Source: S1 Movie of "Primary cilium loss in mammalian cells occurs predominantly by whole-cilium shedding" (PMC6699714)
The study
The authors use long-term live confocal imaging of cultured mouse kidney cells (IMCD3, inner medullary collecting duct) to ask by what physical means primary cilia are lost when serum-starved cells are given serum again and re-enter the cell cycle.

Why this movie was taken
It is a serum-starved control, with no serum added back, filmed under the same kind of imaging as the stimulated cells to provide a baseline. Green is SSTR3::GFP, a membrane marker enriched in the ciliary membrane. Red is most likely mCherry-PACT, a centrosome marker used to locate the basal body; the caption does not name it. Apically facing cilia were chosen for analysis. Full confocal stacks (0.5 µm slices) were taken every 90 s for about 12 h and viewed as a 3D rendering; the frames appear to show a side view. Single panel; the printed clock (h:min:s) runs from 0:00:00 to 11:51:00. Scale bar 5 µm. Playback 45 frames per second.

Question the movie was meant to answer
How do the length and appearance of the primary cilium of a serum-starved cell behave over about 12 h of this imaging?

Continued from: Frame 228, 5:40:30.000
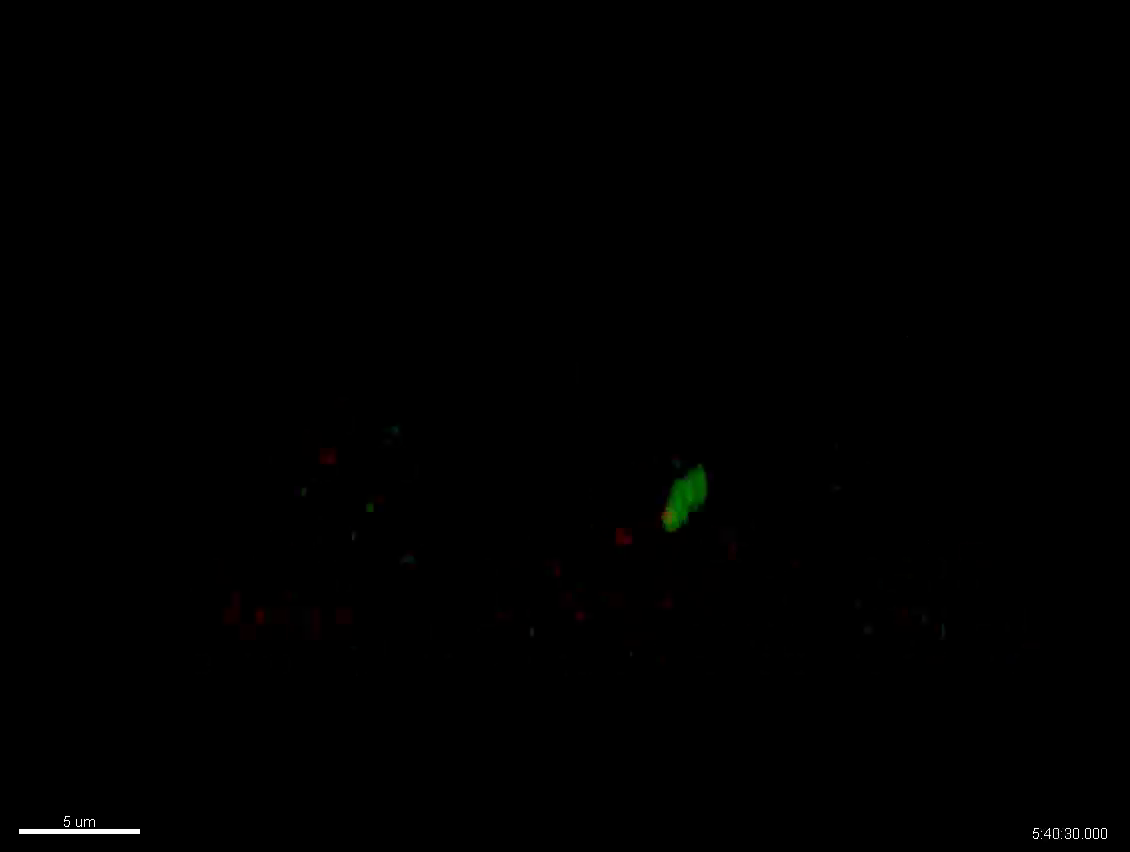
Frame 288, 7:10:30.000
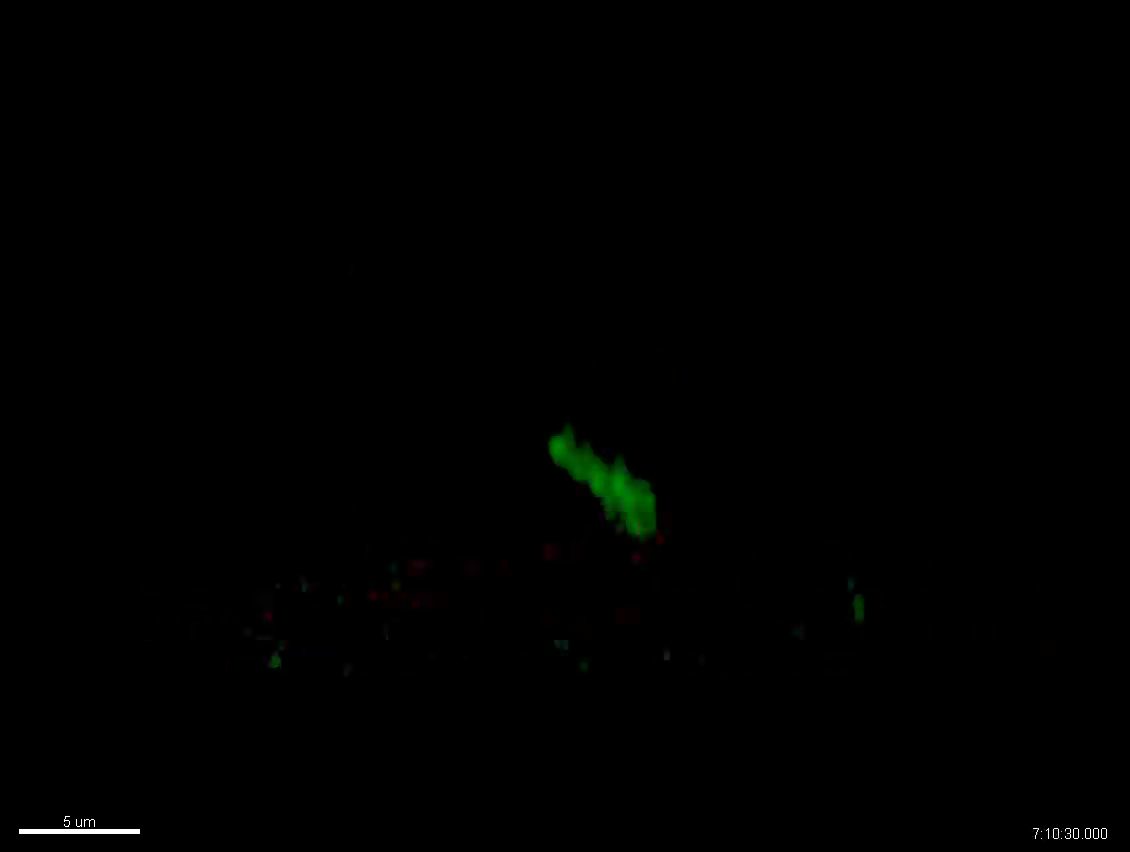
The cilium recovers most of its apparent length, so resorption is an unlikely explanation for most of the earlier dip. Between 5:42 and 5:52 the shaft lies 40 to 67 degrees over and reads only 3 to 4 µm. As it swings upright, SSTR3::GFP marks 5.4 µm by 5:55:30 and 6 µm by 5:58:30, a gain of about 2.6 µm in the 9 minutes after 5:49:30. That would need growth near 17 µm/h, far too fast for likely axoneme assembly. Most of the axoneme probably persisted, hidden by a lean along the viewing axis, by folding or beyond the imaged volume; some real shortening and regrowth remains possible.

Since then readings have mostly run from 5.5 to 7.5 µm, and they jump with posture: 5.8 µm leaning at 6:40:30, then 7.9 µm upright 90 s later. The 5.5 to 6 µm now, with the shaft leaning roughly 45 degrees to the opposite side, therefore does not establish renewed loss. The foot also moves about 4.5 µm sideways and partly back, so the cell or field is still shifting. The nearest clear centrosomal marker lay nearly 3 µm below the foot at 6:25:30, but a spot adjoined the foot again 90 s later, arguing against detachment. It is faint beside the foot now.

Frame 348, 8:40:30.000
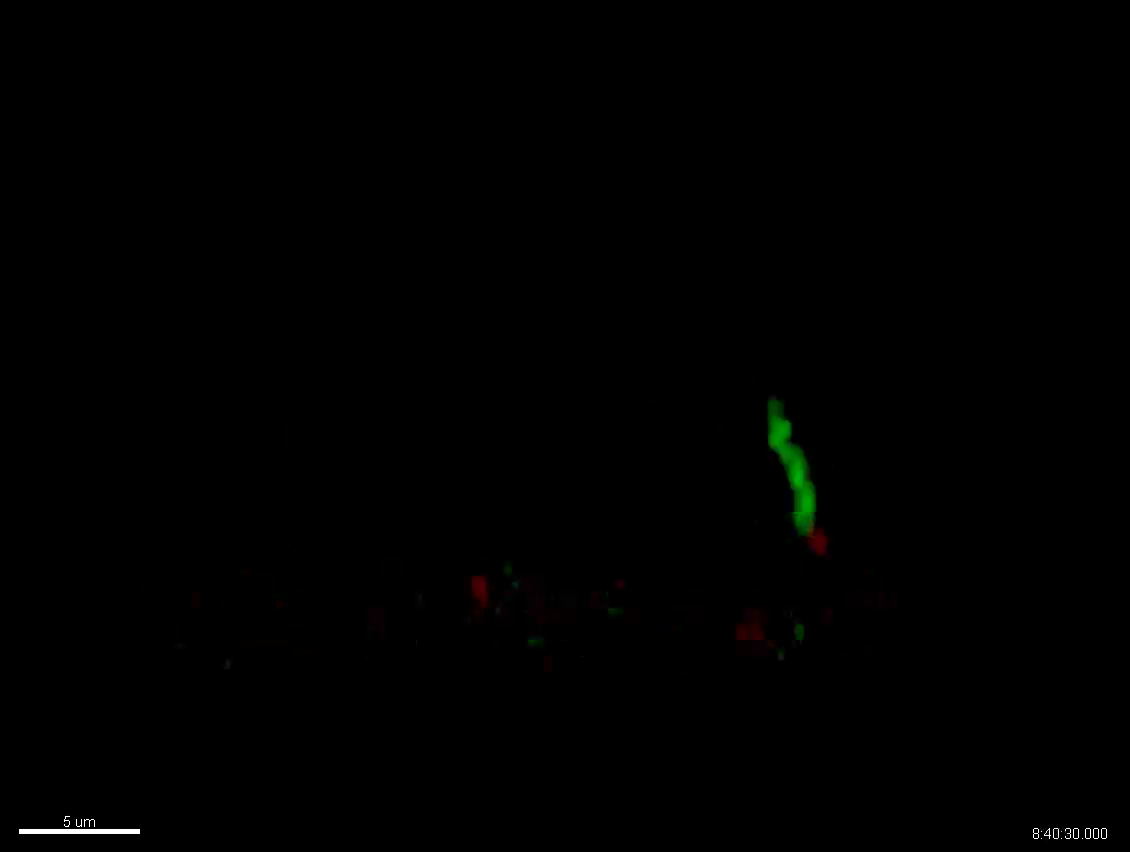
The cilium persists without serum through these 90 minutes, with no sustained shortening. SSTR3::GFP marks about 5.5 µm of shaft at 7:25:30, 7 µm at 7:40:30, 5 µm at 8:25:30 and 6 µm now. These reversals look more like pose and detection error than cycles of disassembly and regrowth, and they further weaken resorption as the cause of the earlier dip.

The foot travels about 6 to 7 µm sideways, mostly by 7:40:30, while staying at much the same height above the layer. The cell or its apical surface probably migrated or rearranged; field drift is also possible, because the dim patches below cannot be followed. The centrosomal marker looks offset at 7:25:30 but adjoins the foot from 7:40:30 onward, supporting an attached basal body that moves with the axoneme.

The shaft swings through upright and leans back as it narrows from over 1 µm to about 0.7 µm, favouring sway smear over membrane swelling. Its outer third kinks again, consistent with a more flexible distal axoneme, and no clear piece is released.

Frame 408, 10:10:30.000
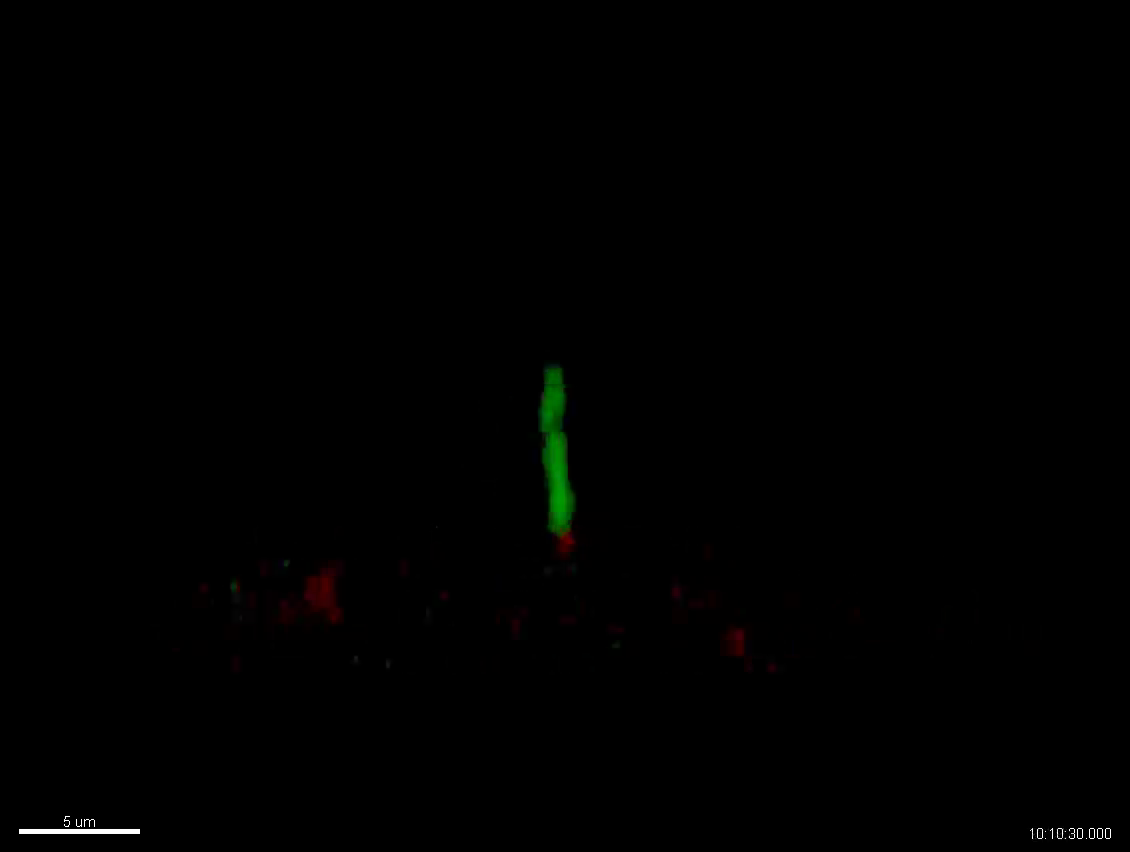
The starved cell still has its cilium after more than 10 hours. SSTR3::GFP marks about 5 µm of shaft at 8:55:30, about 6 µm in most stacks after that and 7 µm now, close to the starting length, so there is no sustained loss in this interval. The shortest of these readings came with the shaft upright, so visible lean alone does not explain the variation; hidden lean along the viewing axis, detection error or modest regrowth could contribute.

The foot travels about 10 µm sideways, some 6 µm of it between 8:55:30 and 9:10:30, while the brighter marker patches below shift only 1 to 2 µm. From 9:10:30 to 9:40 one of those patches then moves about 5 µm the same way while the foot stays nearly still. Movements this independent cannot be field drift alone, so this cell and probably its neighbours are migrating or rearranging within the layer.

The shaft leans to 45 degrees or more around 9:25 to 9:30, then rises upright and narrows again. The centrosomal marker, faint at times, now sits directly under the foot, consistent with a still-anchored basal body. The step in the outer shaft resembles earlier sway, and no sizeable piece is released.

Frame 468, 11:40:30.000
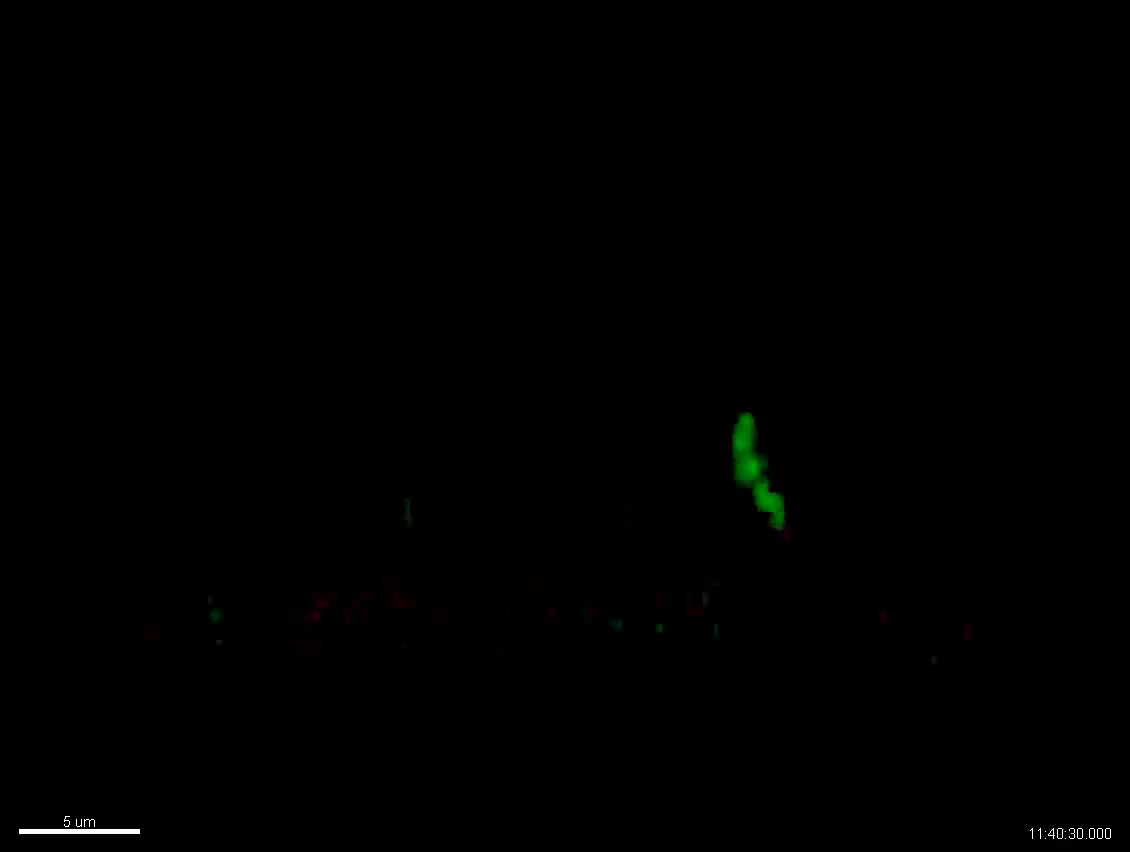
The starved cell still carries its cilium near 12 hours, and it has neither shed the cilium nor resorbed it fully. SSTR3::GFP marks about 5.5 µm of shaft at 10:25:30 and 6.5 to 7 µm at 10:40:30. From 10:55:30 onward the stacks read 3.6 to 5.9 µm, most near 5, against a typical 6 µm before. A lower level held over 45 minutes makes modest shortening plausible. The low readings include upright shafts, so visible lean is not the whole cause, but hidden tilt or weak detection gave a deeper dip before that recovered.

The foot travels about 9 µm sideways in steps, with a brief backward one, at a nearly constant height. Where neighbouring marker patches can be followed they barely move, which again favours movement of the cell or its apical surface over field drift.

The shaft leans one way, then the other by 11:25:30, and now bends mid-shaft, probably sway. The centrosomal marker keeps reappearing at the foot, though faint now, as expected of an anchored basal body. A second spot beside it at 11:25:30 could be a daughter centriole, but it is not seen now. The faint receptor-positive streak about 15 µm away cannot be traced to this cilium.

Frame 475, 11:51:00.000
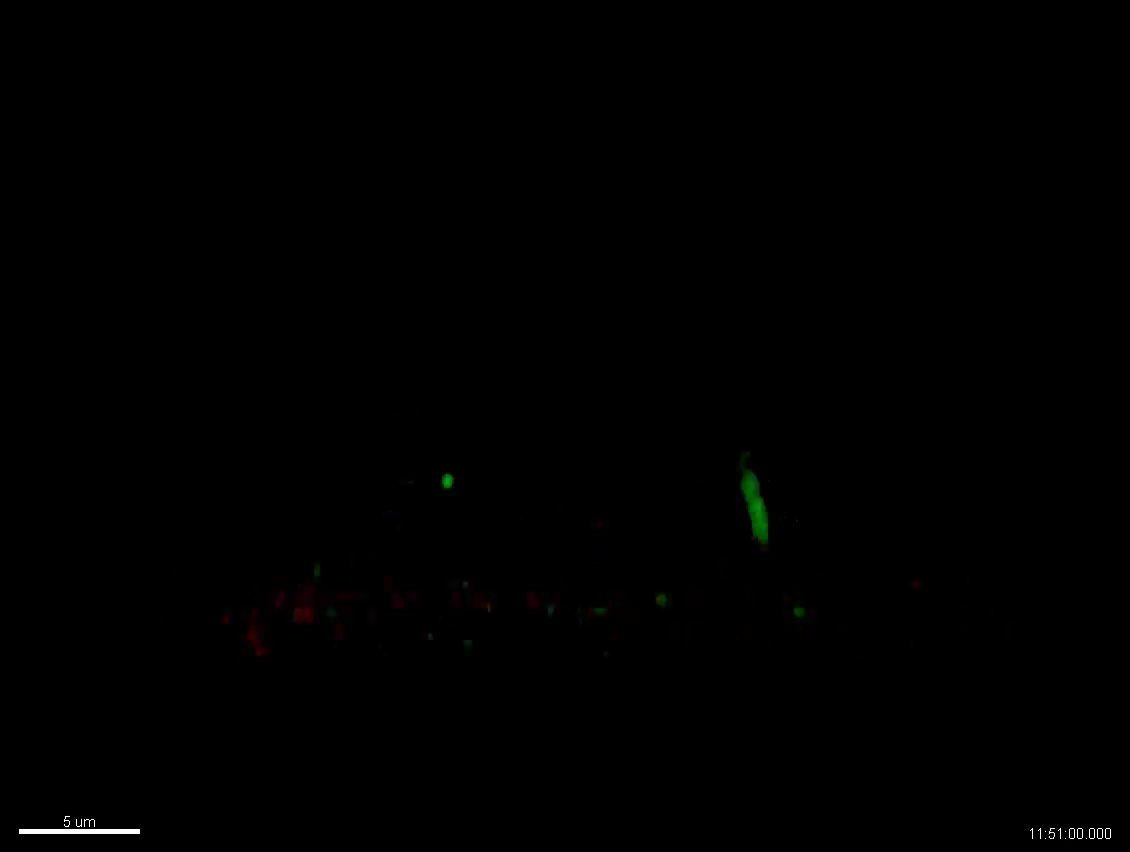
At the end of nearly 12 hours without serum, the collecting duct cell still has an anchored, receptor-rich cilium, but it now looks shorter. SSTR3::GFP marks about 5 µm of shaft at 11:40:30, then 3.7 to 5 µm from 11:42:00 to 11:48:00 and about 3.7 µm now, counting a faint hook at the tip. The typical reading has slipped from about 5 µm after 10:55:30 to about 4.3 µm in the last half hour, so slow resorption has become more plausible. Yet readings still move by over 1 µm between stacks, the tip is dim, and an even deeper dip near 5:30 recovered, so hidden length remains possible.

The shaft swings briefly to the opposite side, then through upright to a lean of about 30 degrees by 11:49:30 and about 15 degrees now, so passive pivoting continues. The centrosomal marker sits clearly at its foot from 11:43:30 to 11:49:30, supporting an attached basal body, although it is too faint to see now.

No piece is seen leaving the shaft; the bright receptor-positive spot about 12 µm away cannot be traced to it. This baseline therefore shows persistence without abrupt whole-cilium loss, but its length readings vary by several micrometres.

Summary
A serum-starved collecting duct cell keeps a primary cilium: a microtubule axoneme built on a basal body, sheathed in receptor-rich membrane. In other work, balanced tubulin delivery and loss maintain its length. Here SSTR3::GFP marks a shaft of about 7.3 µm in the first half hour, 8 to 8.5 µm from about 1:00 to 2:25 and 7 to 7.5 µm from 3:00 to 3:55. The shaft pivots and its outer part bends, probably passively, while the centrosomal marker repeatedly reappears at its foot, consistent with an anchored basal body.

From about 3:50 the basal body climbs some 5.5 µm, peaking at 4:04:30, and sinks again by 4:24 while the shaft lies nearly flat. Apparent length then falls erratically to 2.3 to 3 µm between 5:24 and 5:40:30. It climbs back to 6 µm by 5:58:30, gaining 2.6 µm in 9 minutes, too fast for likely regrowth, so hidden length probably contributed. Readings then mostly run from 5.5 to 7 µm until 10:55. They drop to about 5 µm, then to about 4.3 µm in the last half hour, with about 3.7 µm at 11:51:00 and about 4.1 µm in the last stack at 11:55:30. The foot drifts sideways throughout: with its neighbours for the first 2.5 hours, and often independently of them later.

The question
The movie answers this partly. The cilium persists from start to end, bending and leaning, and never disappears in an abrupt whole-cilium loss. Its length is less certain. The mid-movie dip recovered, but the decline after 10:55 did not recover fully before filming ended, so late slow resorption is possible. Lean along the viewing axis, dim signal or a tip outside the imaged volume could mimic it; readings jump by 1.5 to 2 µm within 90 s. A neighbour's cilium that comes and goes between 1:04:30 and 2:00 shows that the volume edge can cut a cilium short. Small tip-shedding events could pass unnoticed. In a similar IMCD3 SSTR3 line, starved control cilia stayed relatively constant in length (PMC12324684). One cell cannot define the whole baseline, and there is no serum-treated cell here for comparison.

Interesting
1. The cilium's apparent length dips and recovers between about 4:00 and 6:00. It could reflect hidden tilt, folding or clipping, weak detection, or partial disassembly and regrowth. I favour hidden length, with moderate to high confidence, because of the 90 s jumps and the speed of recovery as the shaft swung upright. Measuring length along the shaft in the original stacks, with an independent axoneme marker, would separate them.

2. The foot rises and falls around 4:04 and travels sideways by as much as 10 µm, as between 8:40 and 10:10. Neighbouring marker patches shift only 1 to 2 µm during its fastest move, and one then moves about 5 µm while the foot is still. The cells may be migrating or rearranging. Confidence is moderate to high for relative movement, low for its cause. Membrane and nuclear labels would test this, and a cell-cycle reporter would check for spontaneous re-entry.

3. The outer third repeatedly kinks or looks separate, then rejoins within 90 s (0:15, 0:52:30 to 0:54, 3:55:30). The distal axoneme may be more flexible, or these may be sway artefacts; tip shedding is unproven. Confidence is moderate. Faster imaging and electron tomography of the axoneme would help.

